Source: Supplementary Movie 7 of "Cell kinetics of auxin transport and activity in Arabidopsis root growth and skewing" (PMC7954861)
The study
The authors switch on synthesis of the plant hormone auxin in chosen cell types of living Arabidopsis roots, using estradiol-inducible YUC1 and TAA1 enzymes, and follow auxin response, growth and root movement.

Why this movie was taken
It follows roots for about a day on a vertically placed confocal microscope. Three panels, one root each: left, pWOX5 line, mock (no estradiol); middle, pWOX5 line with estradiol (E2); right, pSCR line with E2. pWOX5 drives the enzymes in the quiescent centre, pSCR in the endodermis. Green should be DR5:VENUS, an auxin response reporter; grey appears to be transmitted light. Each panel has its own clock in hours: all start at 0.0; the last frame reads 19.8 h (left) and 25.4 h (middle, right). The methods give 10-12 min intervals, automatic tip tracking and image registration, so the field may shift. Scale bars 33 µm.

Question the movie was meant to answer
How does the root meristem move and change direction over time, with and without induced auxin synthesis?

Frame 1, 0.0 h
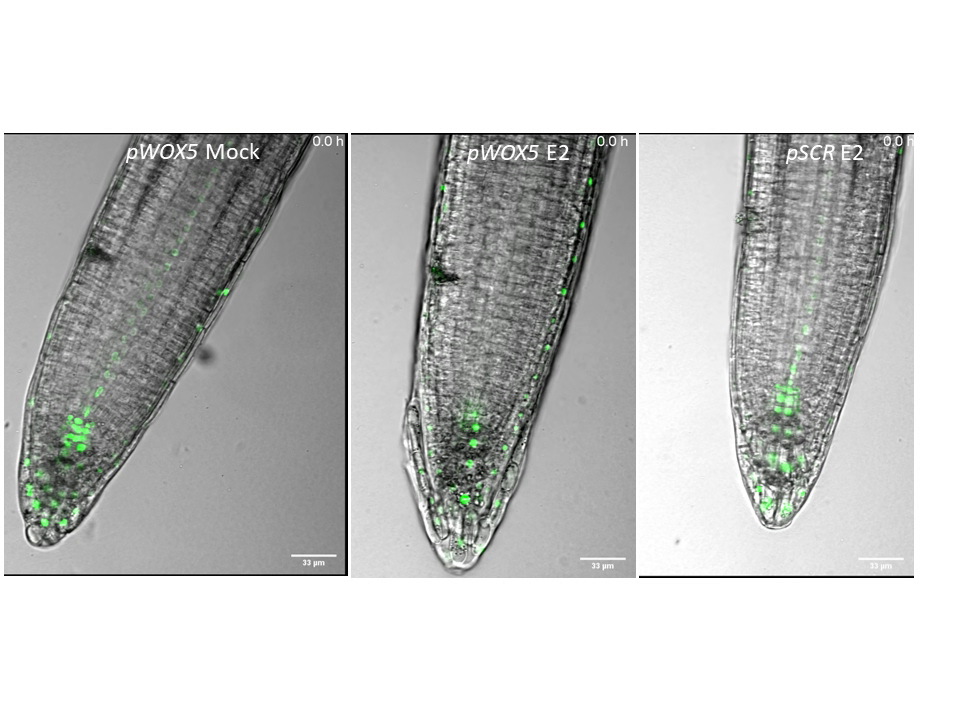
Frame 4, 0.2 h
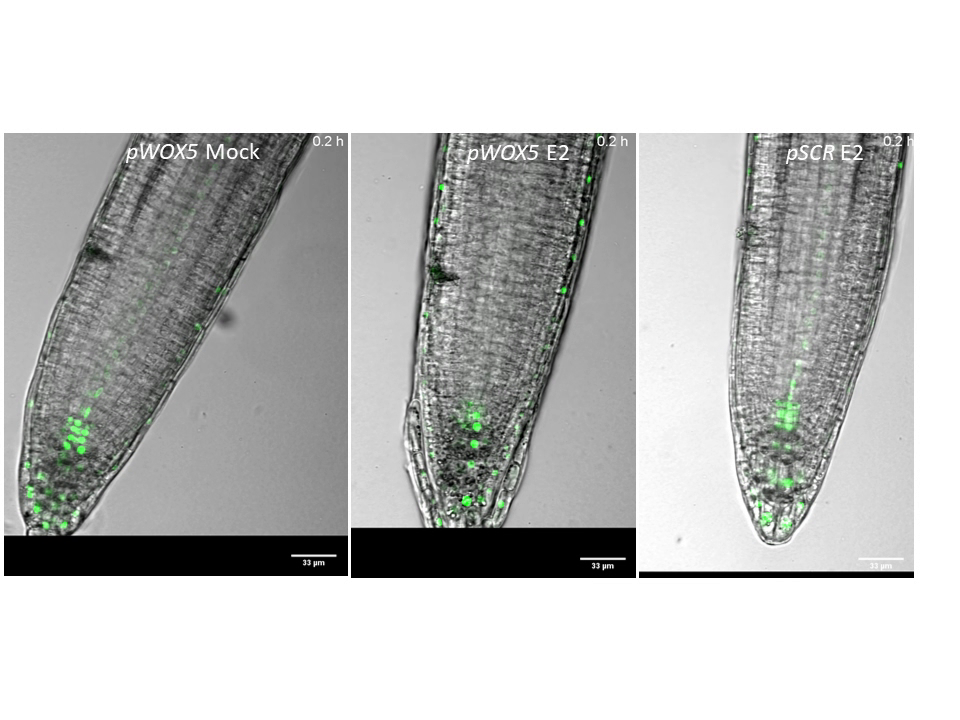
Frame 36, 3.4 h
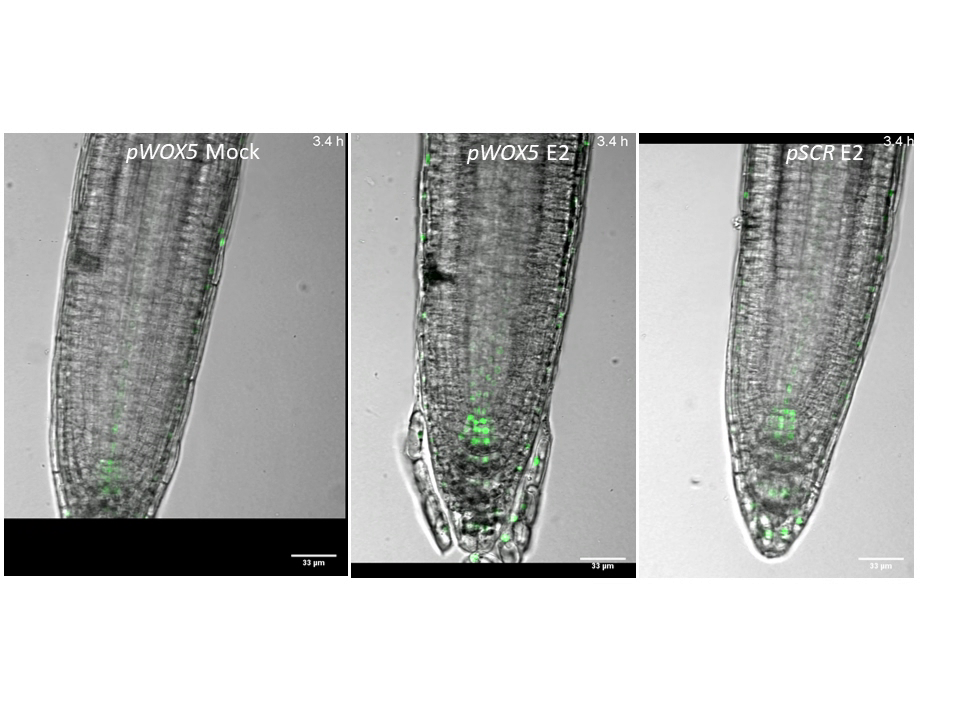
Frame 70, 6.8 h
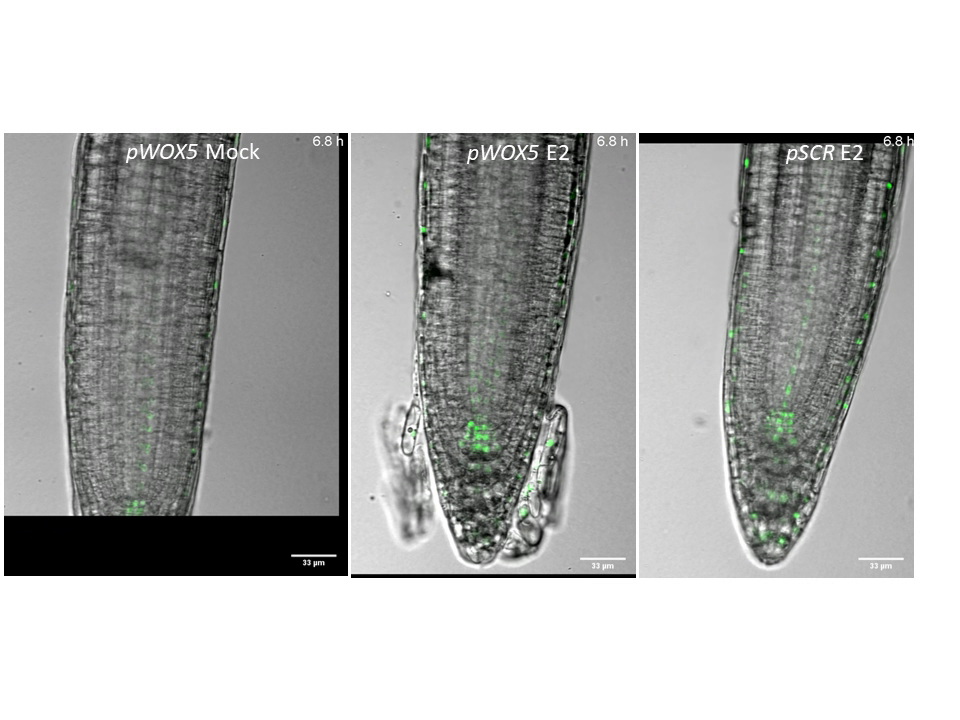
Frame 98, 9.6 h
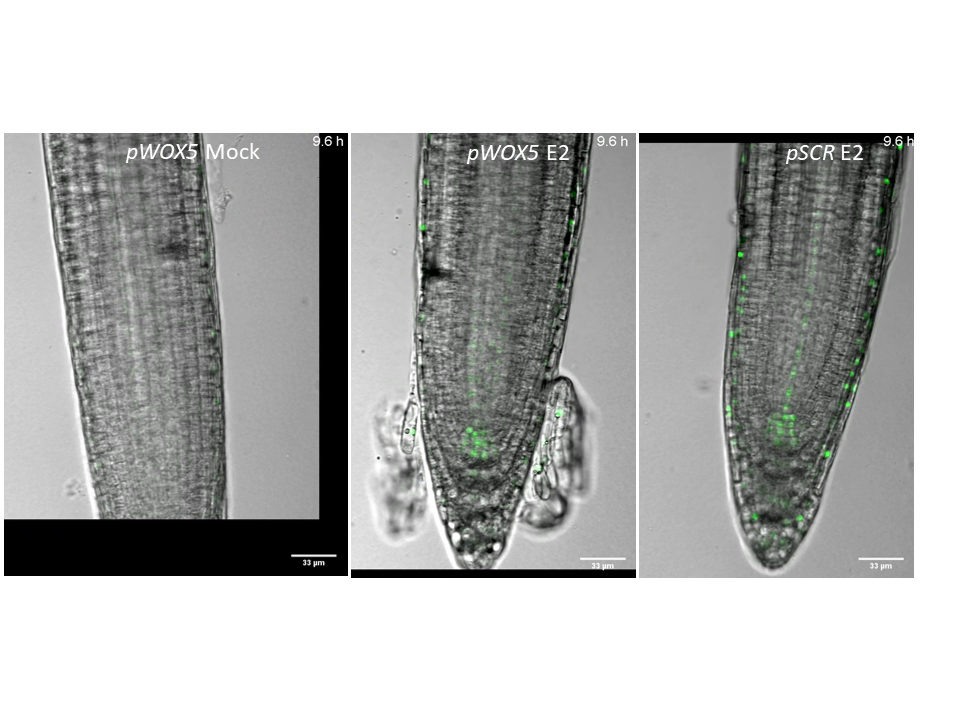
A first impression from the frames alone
The meristem itself lengthens, much faster in the mock root than in the pWOX5 E2 root. The mark holds its place in both panels while the niche moves steadily tipward, so registration probably follows tissue near the mark rather than the tip. My contact-sheet estimate for mark to niche is about 135 to 180 µm in 6.8 h in the mock root, or roughly 4% per h. In pWOX5 E2 it is about 107 to 122 µm over the same time, or about 2% per h. The mock niche leaves view because the tissue in between grows. This corrects the notes, which treated the early meristem as essentially unchanged. It suggests that growth is restrained inside the division zone as well as in the elongation zone. The two marks started at different distances from the niche and there is one root each, so position along the root could explain part of the difference.

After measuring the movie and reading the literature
Extra auxin slows stretching inside the root meristem
In 3 of 3 untreated Arabidopsis roots the 0.12 mm behind the stem-cell niche kept lengthening by about 5-7% per hour, while in 4 of 4 roots making or given extra auxin this fell within about six hours to 0.7-1.5% per hour.

The first reader saw the niche move away from a fixed mark, faster in the mock root than in the induced pWOX5 root, and worried that the marks lay at different distances. The observation holds, and that worry can be removed. What cannot be removed is that there is one root per condition in this movie, with no uninduced pSCR root and no estradiol-only control.

I straightened each root along its midline, because the mock root swings by about 27 degrees and rolls. From mark to niche the mock root grows from about 119 to 177 µm and the pWOX5 E2 root from about 90 to 107 µm in 6.6 h. I then ignored the mark and followed wall texture between images. The method recovers imposed stretches of 0.5 and 1% and predicts the green niche within 3 px.

Within 120 µm of the niche, mock tissue stretches at 6.1-7.1% per hour throughout. pWOX5 E2 falls from 4.8 to 1.5 and pSCR E2 from 3.6 to 0.7. The gap is present at every matched distance, including the nearest 60 µm: 5.8, 2.4 and 1.6 on average. In Movies 4 and 5 mock roots hold 4.5-5.6, while NAA roots fall from 2.5-2.8 to about 1. In all, 3 of 3 mocks are steady and 4 of 4 auxin roots slow down. Ablation is an unlikely cause, as the multiply marked mock in Movie 4 keeps growing.

Two results do not fit neatly. The induced roots are slower from the first window, although the paper's Fig. 3b shows such roots starting about as fast as control; and pSCR is the slower here but the faster late in that figure. The starting gap and the promoter ranking may be root variation. The decline within each root is the stronger evidence.

Restraint inside the division zone is therefore supported. Whether cells divide less or enlarge less is untested; walls could not be counted. The paper counts about 45% fewer divisions after NAA and calls it mild. That rolling stops because extension stops is also only inference; the paper itself links skewing tightly to growth.

The paper plots the general loss of velocity but, in what I read, no meristem strain rate. Auxin inhibition of root elongation is well known, and the nearest opened study gives 8.6% per hour at 150 µm in wild type and argues for expansion-suppressing auxin near the quiescent centre. This is a clean new example, not a new principle.

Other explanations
1. Different starting distances of the marks: rejected; the strain differs in every matched band.
2. Mark not fixed in tissue, or registration drift: rejected. Strain is a gradient, immune to shifts; flow agrees with the mark to about 5% in mock and about 1% in pWOX5 E2 (my comparison).
3. Reporter moving rather than tissue: rejected. Wall texture alone shows it, and the NAA movies have no reporter.
4. Tilt or rolling of the mock root: it swings about 27 degrees in-plane and rolls; straightening removes the in-plane part. Out-of-plane tilt was not measured. It would have to change by some 35-45 degrees (my geometry), and the other two mocks agree. Under 5% as the main cause.
5. Ablation damage or phototoxicity: unlikely (5%). The Movie 4 mock root carries several marks and keeps about 4.5-5%/h.
6. Ordinary root-to-root variation: possible for the starting gap; poor for the decline in 4 of 4 auxin roots (about 10%).
7. Estradiol itself: not controlled here; cannot explain NAA (about 5%).

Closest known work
Nearest opened: PMC10671601 (keyword passages), PatchTrack. Same: patch-based strain in Arabidopsis roots; wild type 8.6%/h at 150 µm from the QC (my mock 7.7%/h at 100-160 µm); its abstract supports expansion-suppressing, supraoptimal auxin near the QC. Differs: transport mutants, not a time course after raising auxin. Left as new: the hour-by-hour fall of strain within 0-120 µm after auxin rises, in 4 roots.

PMC5498147 (opened, keyword passages), TipTracker: vertical confocal tracking with division and growth in the meristem; no auxin dose in the passages read.

Not opened, abstracts or openings only: PMC10264606 (auxin inhibits root elongation within 2 min, reversibly), PMC8303113 (growth-repressing NAA proteomes), PMC3620058 (ammonium lowers elemental expansion and cell production).

Older kinematic work on auxin, division and expansion exists from memory but was not found in the open searches, so was not tested.

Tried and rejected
Wall spacing as a test for cell shortening: walls too blurred to count. Automatic midline for Movie 4 failed on the rotated crops; redone on already upright columns, NCC 0.68-0.87. That series still has outlying points near 2.5 h (mock about +10 and -3%/h; NAA also scattered). Movie 5 NAA has a few badly matched pairs (NCC near 0.2), dropped by threshold, and its last window rises slightly, 0.7 to 1.0. Movie 4 distances were scaled by root width, not a scale bar. Frames 1-3 left out: one repeated image followed by a large jump. pSCR mark-to-niche distance not used; its mark was read only roughly. Movie 1 strain not attempted. Mock flow after frame 70 not used because the niche leaves view and the rate becomes erratic.

